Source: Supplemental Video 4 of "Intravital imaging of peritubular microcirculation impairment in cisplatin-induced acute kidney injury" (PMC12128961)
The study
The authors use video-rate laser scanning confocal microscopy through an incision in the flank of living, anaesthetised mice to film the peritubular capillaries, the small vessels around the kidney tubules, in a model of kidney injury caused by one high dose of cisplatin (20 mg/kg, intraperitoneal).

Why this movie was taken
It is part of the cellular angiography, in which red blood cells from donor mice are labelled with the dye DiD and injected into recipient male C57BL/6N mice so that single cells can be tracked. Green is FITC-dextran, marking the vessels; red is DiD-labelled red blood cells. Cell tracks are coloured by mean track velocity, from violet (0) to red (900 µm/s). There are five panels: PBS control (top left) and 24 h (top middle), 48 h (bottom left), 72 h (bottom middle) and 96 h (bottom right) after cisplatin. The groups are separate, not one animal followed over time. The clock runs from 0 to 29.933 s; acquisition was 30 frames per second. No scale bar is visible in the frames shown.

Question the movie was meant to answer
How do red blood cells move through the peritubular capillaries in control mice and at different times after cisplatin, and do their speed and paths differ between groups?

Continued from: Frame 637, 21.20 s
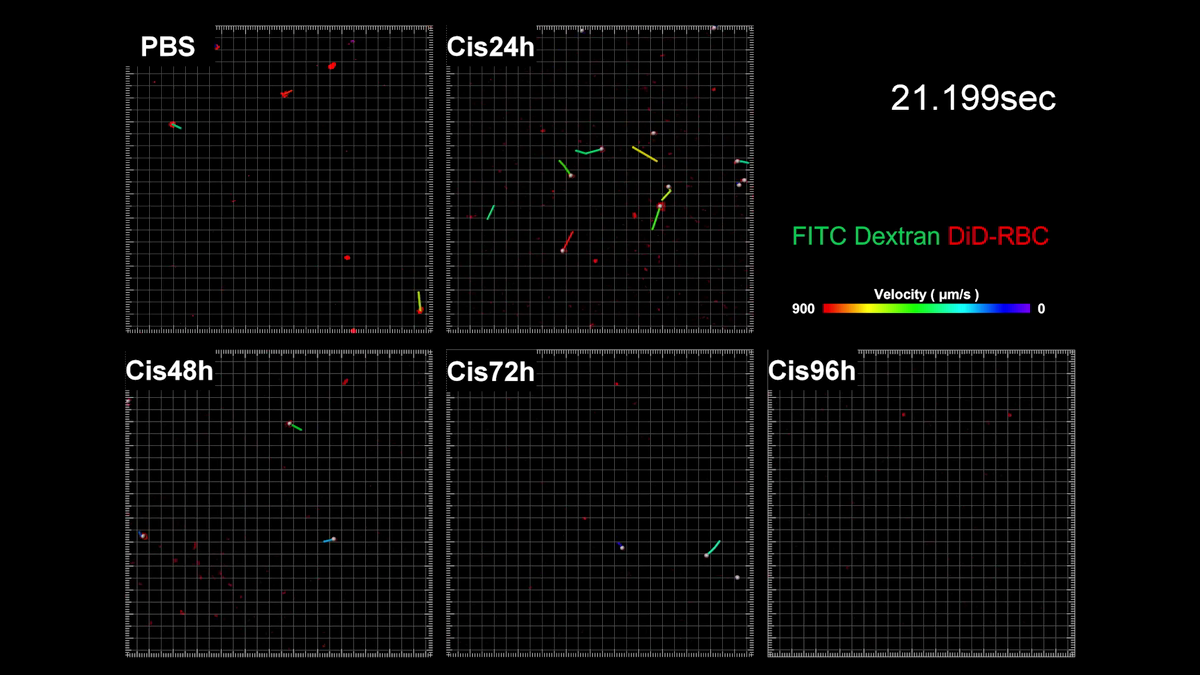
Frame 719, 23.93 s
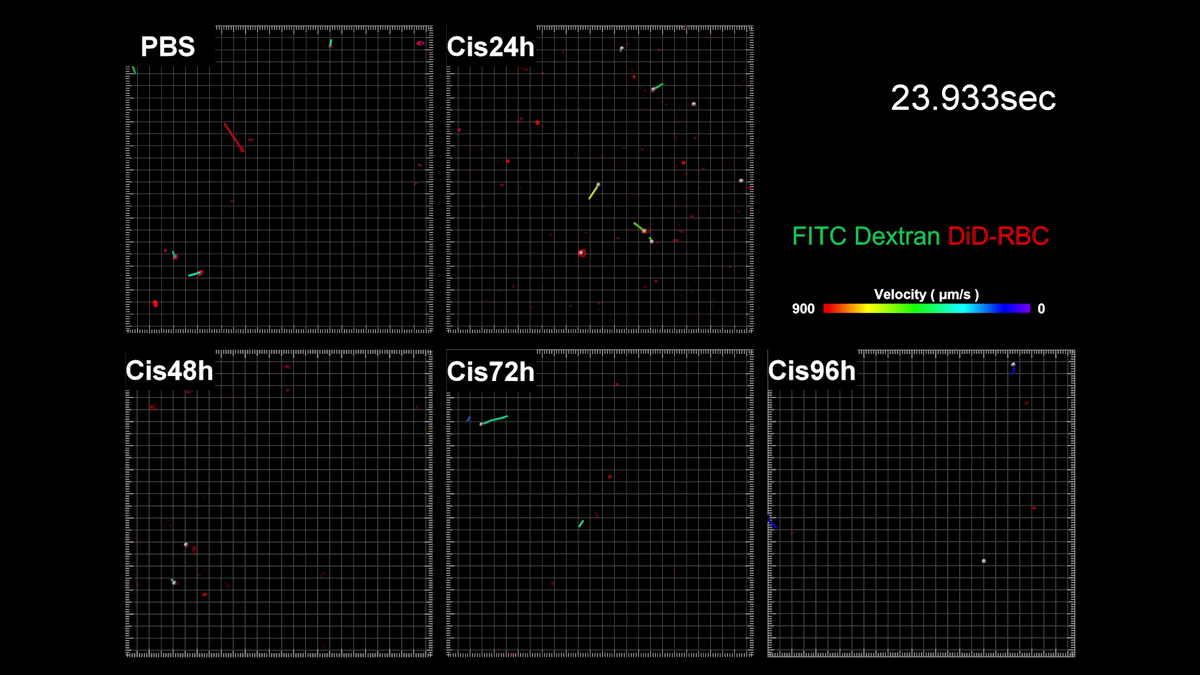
Red blood cells at 96 h creep through widely separated capillaries. What appears to be one cell moves toward the field's edge for almost 2 s at about 50 µm/s, and a second slow cell appears nearby in the last part of that time. Another moves just as slowly at the opposite edge, so more than one route is affected. High downstream resistance, perhaps from narrowing or plugging, could cause this, as could low pressure across these branches.

At 72 h, several cells crossed within about 0.3 s, at roughly 680, 490 and 450 µm/s, the slowest of them rounding a bend. No track was evident for most of the next second, and another cell now crosses the same region at roughly 350 beside a slower one. That route remains open but carries labelled cells only intermittently.

At 24 h, cells kept a wide spread of speeds, from about 300 to 900 µm/s side by side, so branches differ at any one moment. Almost all tracks then lapsed for about 0.2 s while DiD spots stayed visible, a gap in tracking rather than in flow. PBS still reaches 900 beside slower cells, while 48 h passages fell from about 650 to short traces.

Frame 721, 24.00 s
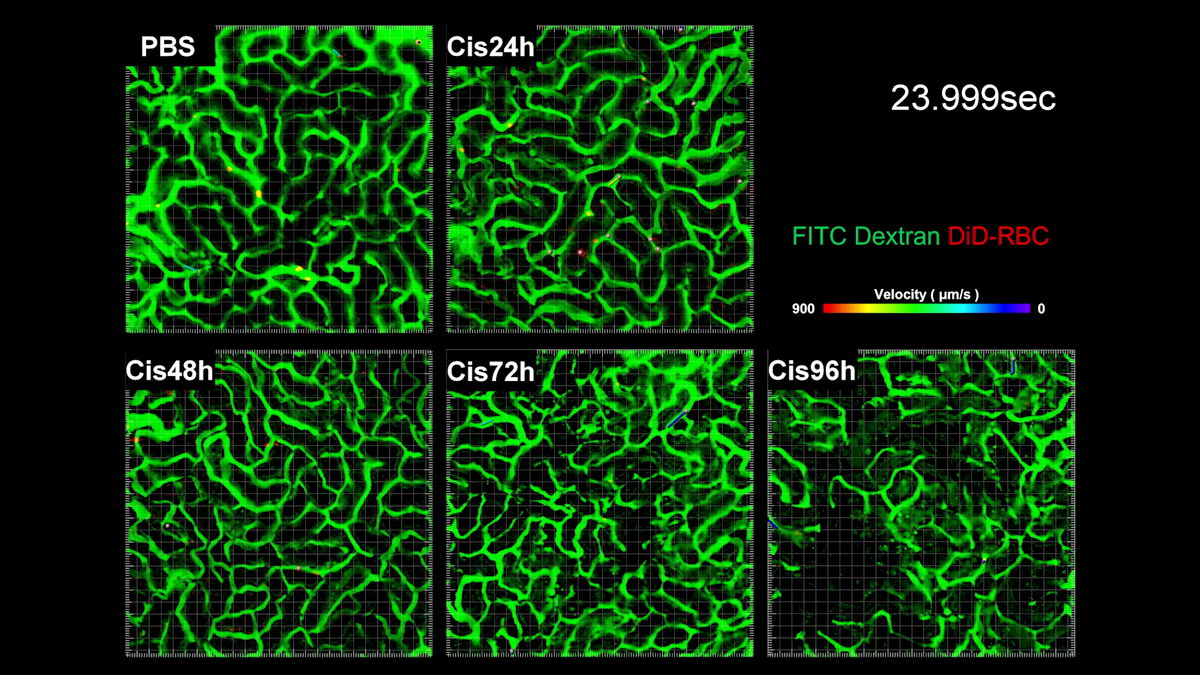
The slow red blood cells at 96 h can now be placed within the plasma-filled network. With FITC-dextran displayed again, that kidney shows the same wide unfilled areas and short, disconnected segments. The two slow cells persist with little advance, one near the top edge beside a short filled segment and the other beside a large unfilled area. Such positions fit high resistance where few side branches can share flow, though vessels may simply leave the focal plane. Only one slow path is clear at each site, so there is no evidence of cells queuing.

At 72 h, the moderate path is fading, and a cell averaging roughly 100 to 140 µm/s lies along a different, filled capillary. Dextran filling therefore does not guarantee brisk transit.

PBS and 24 h vessels appear well connected. PBS shows only a short, slower path, while one 24 h cell averages about 650 and a short 48 h path about 750. In 0.07 s, these momentary differences do not indicate changing perfusion.

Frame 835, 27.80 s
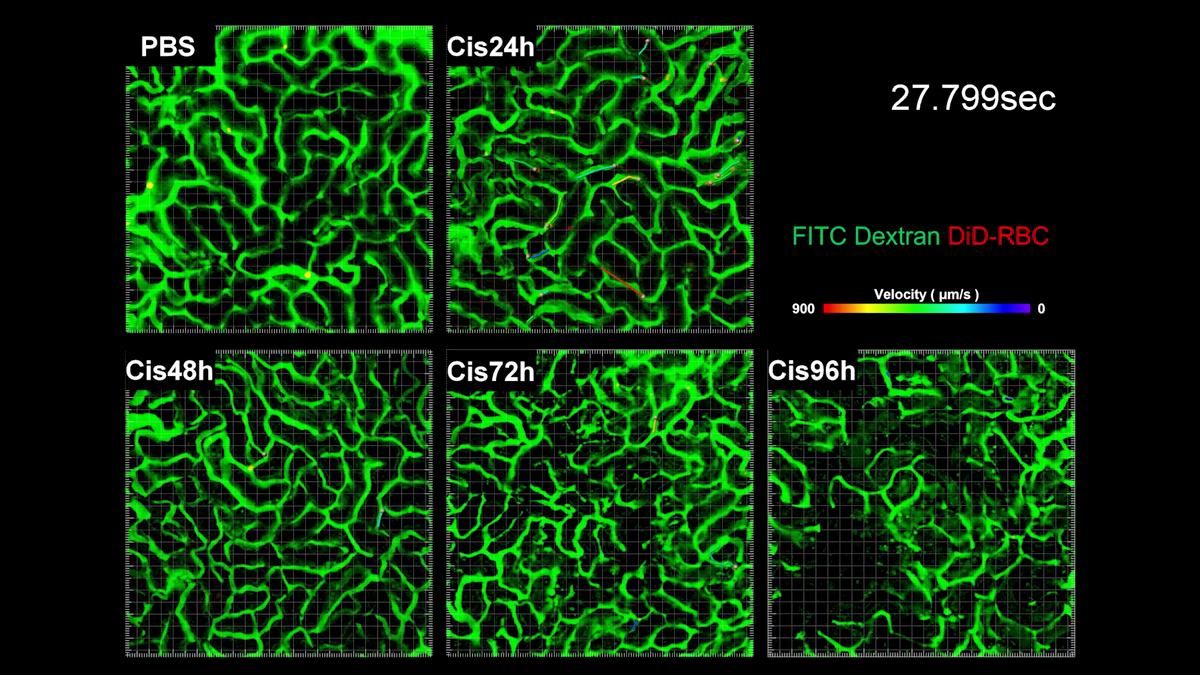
Red blood cells at 96 h still squeeze slowly through capillaries outlined by plasma. One, near the bottom of the scale, creeps along a capillary for about 1 s. Later another slow cell moves along a neighbouring segment in the opposite direction, then turns away toward poorly filled tissue. This weakens my link between slowing and poorly filled surroundings: a filled lumen can still delay cells, perhaps through a narrow or plugged stretch downstream or weak driving pressure. Movement beyond a filled segment also hints that some unfilled areas contain vessels the dextran layer does not show.

At 72 h, what is probably one cell creeps along a capillary and round its bend for just over 1 s before disappearing, and another is creeping elsewhere now. Between them, a cell averaging roughly 700 µm/s crosses a separate capillary. Delay is therefore local or temporary.

At 24 h, paths from about 190 to 840 µm/s coexist. PBS carries fast cells during the interval but shows no clear path now, and 48 h has one near 370, so sparse sampling still limits momentary comparisons.

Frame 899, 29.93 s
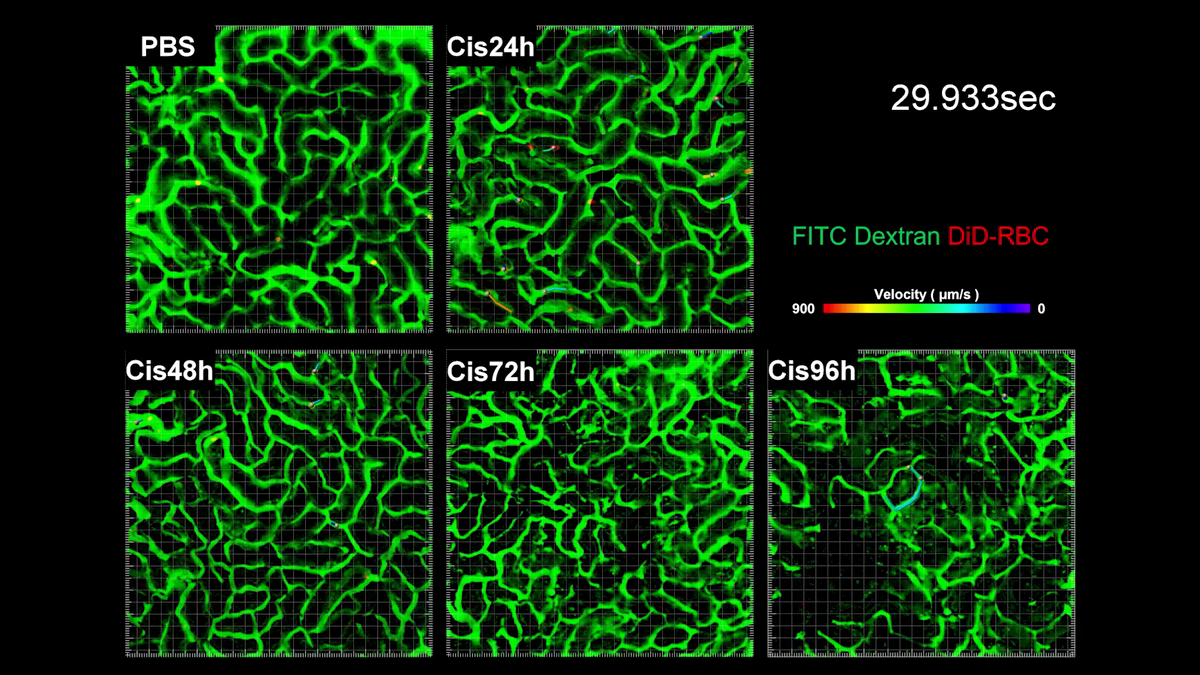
Red blood cells at 96 h can still travel around a surviving capillary loop beside the poorly filled area: one cell now follows it at about 300 to 340 µm/s. This is the same curved route that carried cells at 330 to 410 µm/s between 7 and 19 s. In a capillary near the field's edge, where a cell was already slow at 27.80 s, another passage crept at roughly 100. The remaining network thus carries cells at unequal speeds that tend to recur segment by segment, probably because local resistance differs, though pressure was not measured.

At 72 h, a cell crossed one side of the field at nearly 900 and another soon followed in the same area near 600, while one on the opposite side ran at about 750. Slow cells appeared elsewhere, and no clear path remains now. Fast routes are therefore not confined to one capillary.

The 24 h network stays busy and mixed, from about 250 to 900. Fast passages at 48 h give way to short, slow ones, and PBS shows only brief tracks now.

Across the movie, rapid transit becomes rarer and slow passage more common by 72 and 96 h, without complete stoppage. One field per group cannot show how a single kidney progresses.

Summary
The peritubular capillaries carry blood from the efferent arterioles around the tubules, delivering oxygen and removing reabsorbed fluid. Red blood cells squeeze through this branching mesh at speeds set by pressure and local resistance. While dextran was hidden (6 to 24 s), the median coded speed of tracked passages fell from about 530 µm/s in PBS to 490 at 24 h, 430 at 48 h, 200 at 72 h and 60 at 96 h. PBS and 24 h cells used many routes, from about 200 to 900. At 48 h, passages were intermittent, some fast. At 72 h, about 40% were below 150, yet a few crossed at 600 to 900 (5.8, 9.9, 16.6, 28.5 s). At 96 h, three-quarters were below 150, although one curved capillary repeatedly carried cells at 310 to 410 (7.5 to 18.7 s and 29.93 s). Dextran outlined connected networks through 48 h, shorter segments at 72 h and wide unfilled areas at 96 h (0.00 s).

The dextran pattern is the same image whenever shown, so it cannot show that vessels stayed open or that gaps persisted.

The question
The movie answers this partly. Red blood cells use many fast routes in PBS, many routes of mixed speed at 24 h, intermittent routes at 48 h, and few, mostly slow routes at 72 and 96 h, without complete stoppage. The median falls step by step, but the groups overlap and the clear break is between 48 and 72 h. In the companion capillary map, other fields agree: over 29 s, labelled cells traced roughly 29, 25, 22, 10 and 3% of the PBS, 24, 48, 72 and 96 h fields.

Each group has one field, labelled-cell numbers may differ, and colour gives only a track's mean speed, capped at 900. Many DiD spots lack tracks, especially in PBS, so the fastest cells may be missed. Over dextran, thin tracks take on its colour and mid-speed ones are hard to see. Mechanism is not shown.

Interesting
1. At 96 h, speed belongs to the segment: one loop was quick every time, while another short segment slowed cells to about 60 to 115 at 14.5, 18.7 and 20.5 s. Recurrence is fairly certain; the cause, such as a narrowed lumen or an adherent leukocyte, is a guess. In a companion movie, anti-CD11b after cisplatin left more capillaries carrying red cells than control antibody, but another is captioned as showing that neutrophils in tubules do not impede nearby flow. Image intravascular neutrophils and lumen width at such slow segments, before and after the antibody.

2. The 96 h field has wide unfilled areas and haze between vessels. This could mean lost or unperfused capillaries with leakage, or a shifted focal plane and tubular autofluorescence, which companion movies show before any dextran. In one of them, a 4 kDa dextran also reached the 96 h capillaries seconds later and rose more gradually than in PBS, so weak supply from upstream may contribute. The pattern is clear, the meaning uncertain. Add an endothelial label, take depth stacks, and record baseline autofluorescence.

3. At 72 h, what is probably one cell dropped from about 360 to 60 to 80 µm/s on passing from a curved capillary into the next stretch (20.0 to 21.2 s), where an earlier cell had passed without slowing (11.8 to 12.2 s). A temporary plug or a shift in pressure at a branch could do this. Confidence is moderate for the slowing, low for the cause. Label platelets and leukocytes, and record arterial pressure and breathing, to see which accompanies such events.

